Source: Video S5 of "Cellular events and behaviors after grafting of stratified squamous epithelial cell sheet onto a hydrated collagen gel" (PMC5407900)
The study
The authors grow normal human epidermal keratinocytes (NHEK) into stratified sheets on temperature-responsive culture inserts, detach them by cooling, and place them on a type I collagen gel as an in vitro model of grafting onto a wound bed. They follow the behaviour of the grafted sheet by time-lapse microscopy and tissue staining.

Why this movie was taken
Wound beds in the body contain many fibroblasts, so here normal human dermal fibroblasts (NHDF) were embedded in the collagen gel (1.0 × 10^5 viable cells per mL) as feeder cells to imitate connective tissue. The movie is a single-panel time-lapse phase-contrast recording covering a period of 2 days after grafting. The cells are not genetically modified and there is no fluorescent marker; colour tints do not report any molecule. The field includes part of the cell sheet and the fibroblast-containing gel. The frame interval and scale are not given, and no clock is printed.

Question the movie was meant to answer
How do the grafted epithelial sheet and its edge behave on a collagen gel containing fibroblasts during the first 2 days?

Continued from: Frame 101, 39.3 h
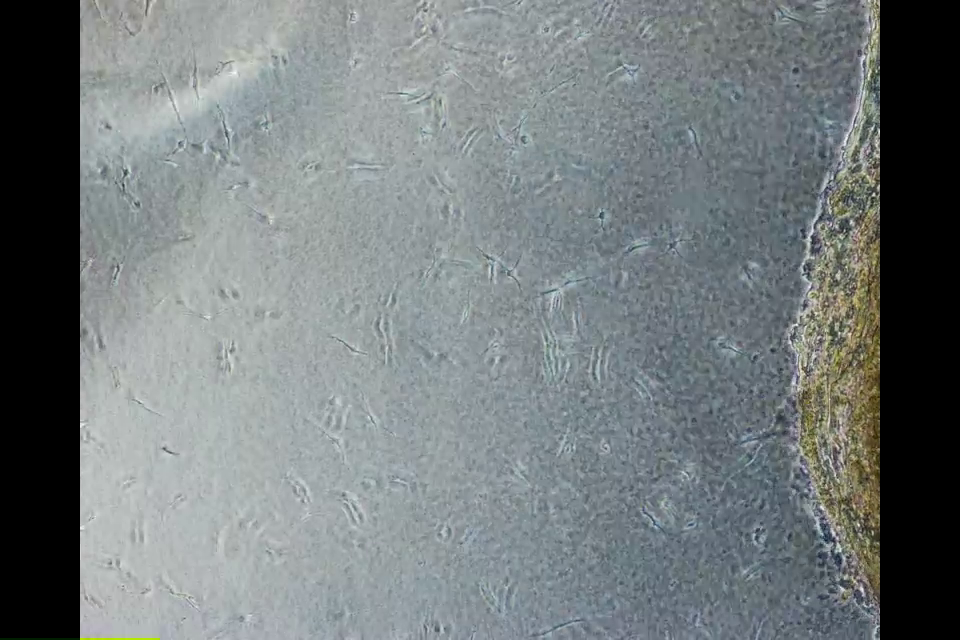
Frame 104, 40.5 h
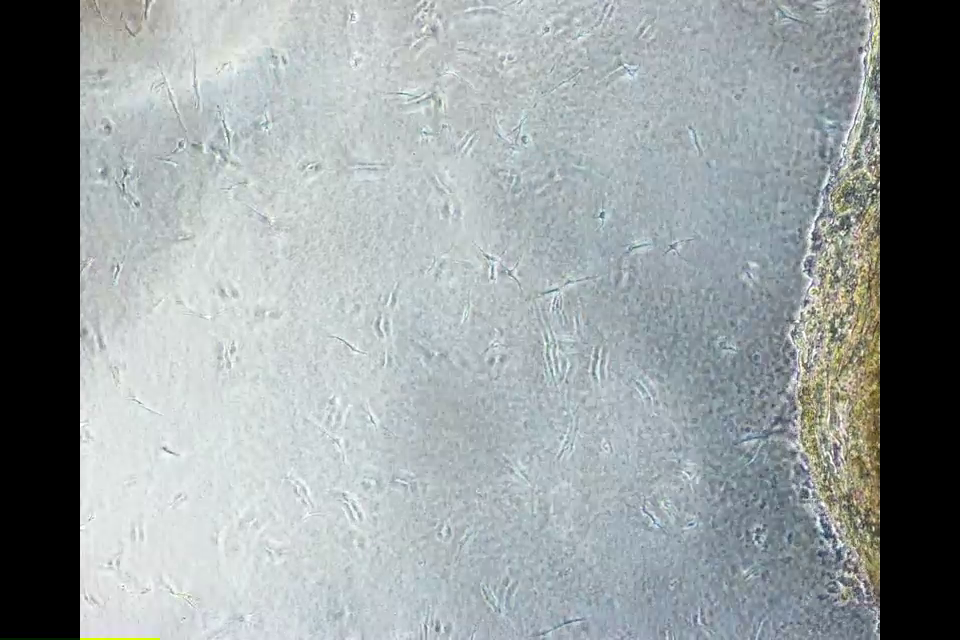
The keratinocyte sheet has almost stopped moving inward: its margin withdraws barely at all at the bulge and upper border and not at all along the lower border. Its tissue nevertheless keeps sliding along the border toward the upper end, so contraction elsewhere in the sheet continues and the steady outline is not a tissue at rest. The upper border and bulge show no lamellipodia. The fringe of dark cells, probably keratinocytes, remains outside the lower border.

The fibroblasts hold their positions, including the spindles and branched cells far from the graft, as expected of cells anchored in collagen. The stellate cell shows fewer arms and the spindle beside the bulge looks shorter, but both change abruptly together with a gel-wide shift in illumination and contrast, so lost visibility of thin processes explains this better than simultaneous retraction. The same caution applies to the spindle's earlier shortening, which leaves the case for fibroblast retraction uncertain. The forked mid-gel cell and its stretched neighbour keep their main processes, which supports their earlier elongation being real.

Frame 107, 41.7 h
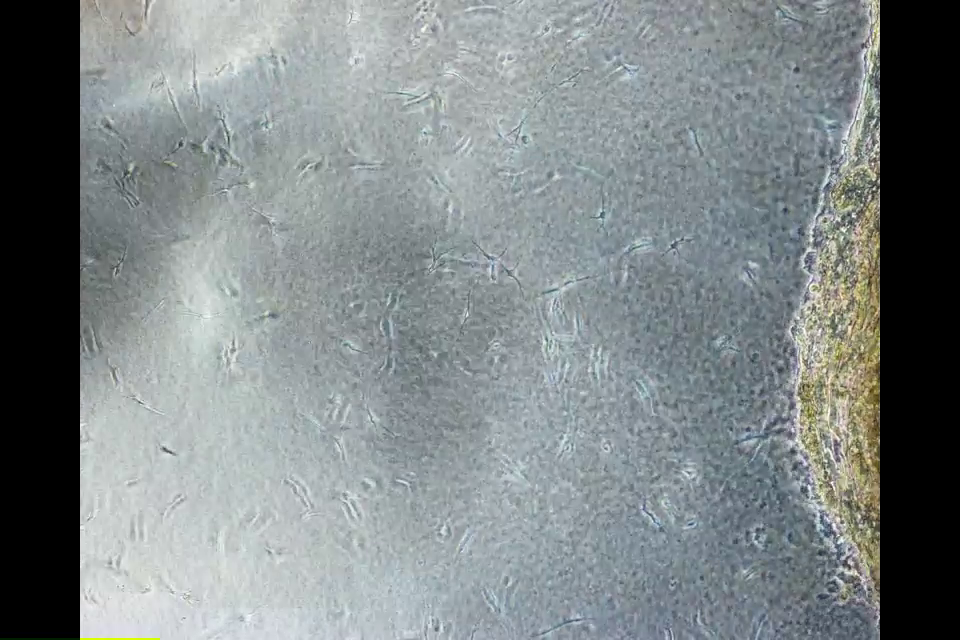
Inward retraction of the keratinocyte sheet has reached a near-balance, with less movement than in any earlier interval, although its tissue still slides along the border. Just below the bulge, several dark cells have become distinct outside the thick edge. They are probably marginal keratinocytes beginning to grip the collagen on their own, because they are slowing while the thick sheet beside them keeps sliding. With the lower fringe, this suggests that outgrowth is starting locally; the upper border still shows none.

Among the fibroblasts, one isolated spindle on the side of the gel away from the graft is now shorter: the end facing away from the graft has drawn back and gained a bright halo, while the other end holds its place. This fits local detachment and actomyosin-driven retraction, although tilting out of focus is possible. Many other fibroblasts look sharper and more branched, including the one beside the forked mid-gel cell, but the gel is also less brightly lit there. Better visibility explains most of that change, so widespread new protrusion cannot be inferred.

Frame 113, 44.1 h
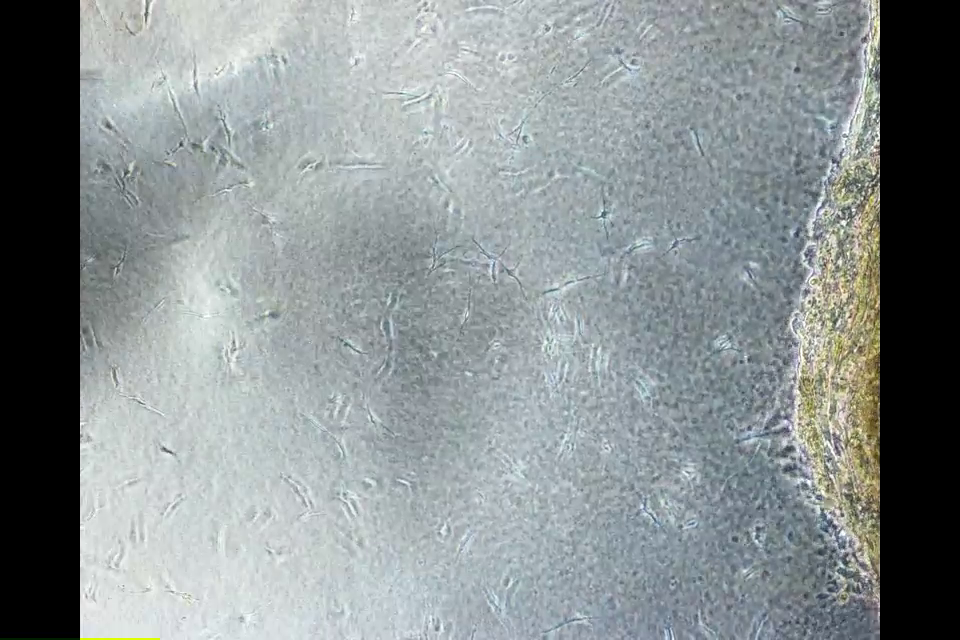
Keratinocyte outgrowth is now visible just below the bulge. Several dark, finger-like cells reach outward from the thick edge onto the collagen, and their tips advance by a fraction of a cell length. They no longer follow the sheet as it slides along its border, so they are probably marginal keratinocytes crawling on new integrin adhesions; no molecule is reported here. The thick tissue has essentially stopped moving inward, and its lower part edges slightly outward. Folds and dark material inside it shift because the sheet still slides along the border. The upper border shows no outgrowth.

The fibroblasts continue to remodel individually. On the side away from the graft, one becomes a visibly longer spindle, probably by actin-driven extension along collagen. In the cluster far from the graft, another cell's dark body becomes stretched along its process, suggesting that its contents are moving along an anchored arm. Most neighbours keep their positions, so the fibroblasts reshape without producing measurable gel-wide contraction here.

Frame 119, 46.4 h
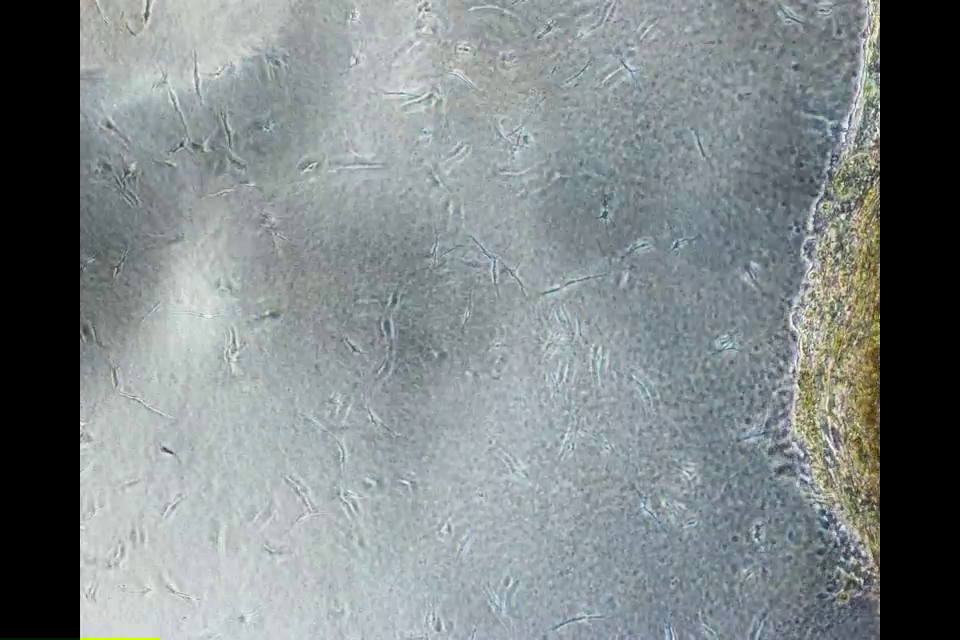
The keratinocytes below the bulge keep advancing onto the collagen: the dark, finger-like cells lengthen outward and hold their place along the border, while the thick sheet behind them still slides past. The thick edge has stopped retracting, and its lower part again moves slightly outward. Crawling marginal cells may be starting to pull it, or its contractile tension may be relaxing; the movement alone cannot separate these. The upper border shows no leading cells.

The fibroblasts largely stay anchored, including the long spindles and branched cells far from the graft. In that region, one cell's thin, spread body becomes more compact and dark early in the interval, then keeps its fine processes, probably through local retraction or a change in depth. The stellate cell and the process beside the bulge look shorter, but uneven lighting and focus make real retraction uncertain. Neighbouring cells do not converge, so fibroblast traction still produces no measurable gel contraction here.

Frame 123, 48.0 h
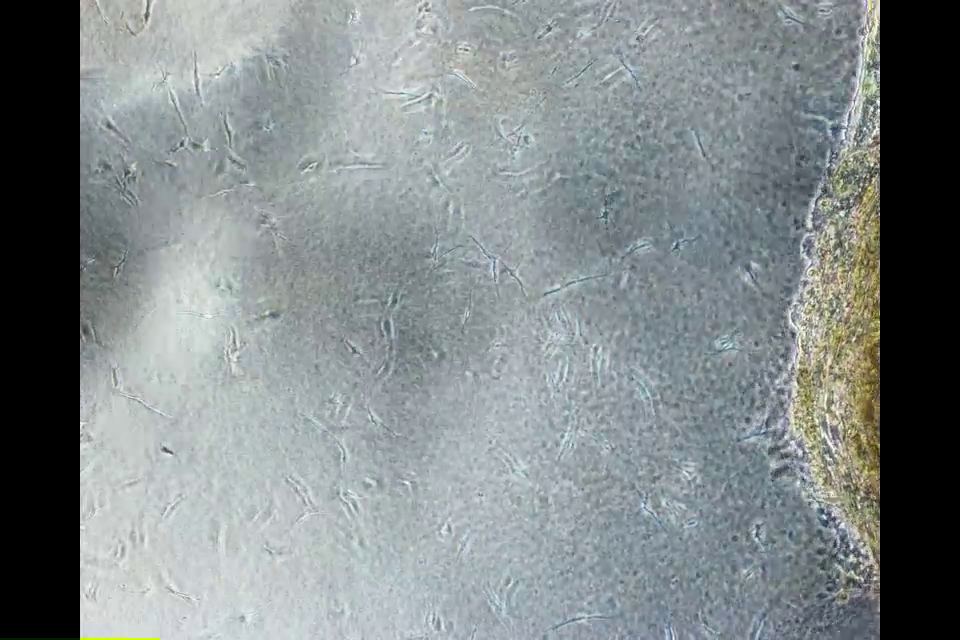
The keratinocyte sheet ends the two days turning from retraction to local outgrowth. The finger-like cells below the bulge advance again and have now extended about one cell length since they first became distinct, while the fringe outside the lower border persists. The thick tissue itself shifts very slightly outward along most of the visible border, too little to separate pull from leading cells from relaxing tension. The upper border still has no leading cells, so re-epithelialisation has begun only along part of the edge. This movie alone cannot show whether the fibroblasts promoted, resisted or did not affect either phase.

The fibroblasts keep their positions and main arms, including the long spindles and branched cells far from the graft, as expected of cells anchored in collagen. Two thin processes there fade, but the surrounding gel brightens and blurs with them, so lost visibility is likelier than retraction. Neighbouring fibroblasts do not converge, so their spreading has still not produced measurable gel contraction here.

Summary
The grafted epithelium first behaved as a contractile tissue that gripped collagen poorly, then began local outgrowth. At 0.0 h its border was smooth. The margin then withdrew by about a fifth of the field's width: roughly a third of this by 7.9 h, half by 14.6 h and nine-tenths by 33.4 h. Inward motion ended at about 42 h. Marginal tissue also slid along the border, and this continued after the outline looked still. Actomyosin tension through cell junctions is the probable driver; in other work blebbistatin reduces shrinkage of lifted keratinocyte sheets (PMC3599259). Near fibroblasts shifted toward the graft, mostly before 26.4 h and only about a tenth as far as the margin, so the sheet dragged the gel a little while mostly slipping.

From about 26 h, dark rounded cells, probably keratinocytes, formed a fringe outside the lower border. From about 42 h, finger-like cells below the bulge advanced by about one cell length by 48.0 h.

The dermal fibroblasts were mostly round at first, visibly elongated or branched by 14.6 h, and widely spindle-shaped or stellate by 33.4–48.0 h, probably through integrin adhesion and actin-rich processes. No fibroblast-driven, gel-wide contraction was evident.

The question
On fibroblast-containing collagen, the visible edge retracts greatly, slows, stops at about 42 h and turns very slightly outward by 48.0 h. Keratinocyte outgrowth begins along the lower part of the edge but not the upper border. The cell identity rests on shape and continuity with the sheet. The companion recording of days 2–4 on fibroblast gel (Video S6) opens with a similar but more continuous fringe that then advances, which supports this reading.

A companion recording on collagen without fibroblasts (Video S1) also shows retraction that slows and reverses, there at about 36 h. Fibroblasts are therefore not required for either phase. One recording of each, at different parts of the edge, cannot show whether fibroblasts change the timing or extent. Most of the sheet is out of view, and without a stated scale absolute speeds are unknown.

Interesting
1. The margin becomes more convex: the upper and lower borders retract farther than the bulge (0.0 versus 40.5 h), and tissue slides along the border toward its upper end. The tissue may be contracting toward a centre out of view, or the bulge may adhere better. The movement is clear but the cause is not. Whole-sheet imaging, laser cuts, myosin inhibition and traction-force microscopy would separate these.

2. Fibroblast-like cells emerge beside the retreating bulge and upper margin, already elongated by 33.4 h. Fibroblasts may spread beneath keratinocytes without anchoring them. I am moderately confident. Labelled fibroblasts, confocal depth imaging and vimentin/keratin staining would confirm their identity and position.

3. Outgrowth begins while the thick tissue is still sliding. Cells below the bulge stop following the sheet and move outward past it, so marginal keratinocytes may gain their own grip before the sheet as a whole anchors. The motion is clear; the adhesion change is inferred. Integrin and keratin staining, live actin imaging, and matched gels with live, growth-arrested or no fibroblasts followed beyond 48 h would test this and any fibroblast effect.

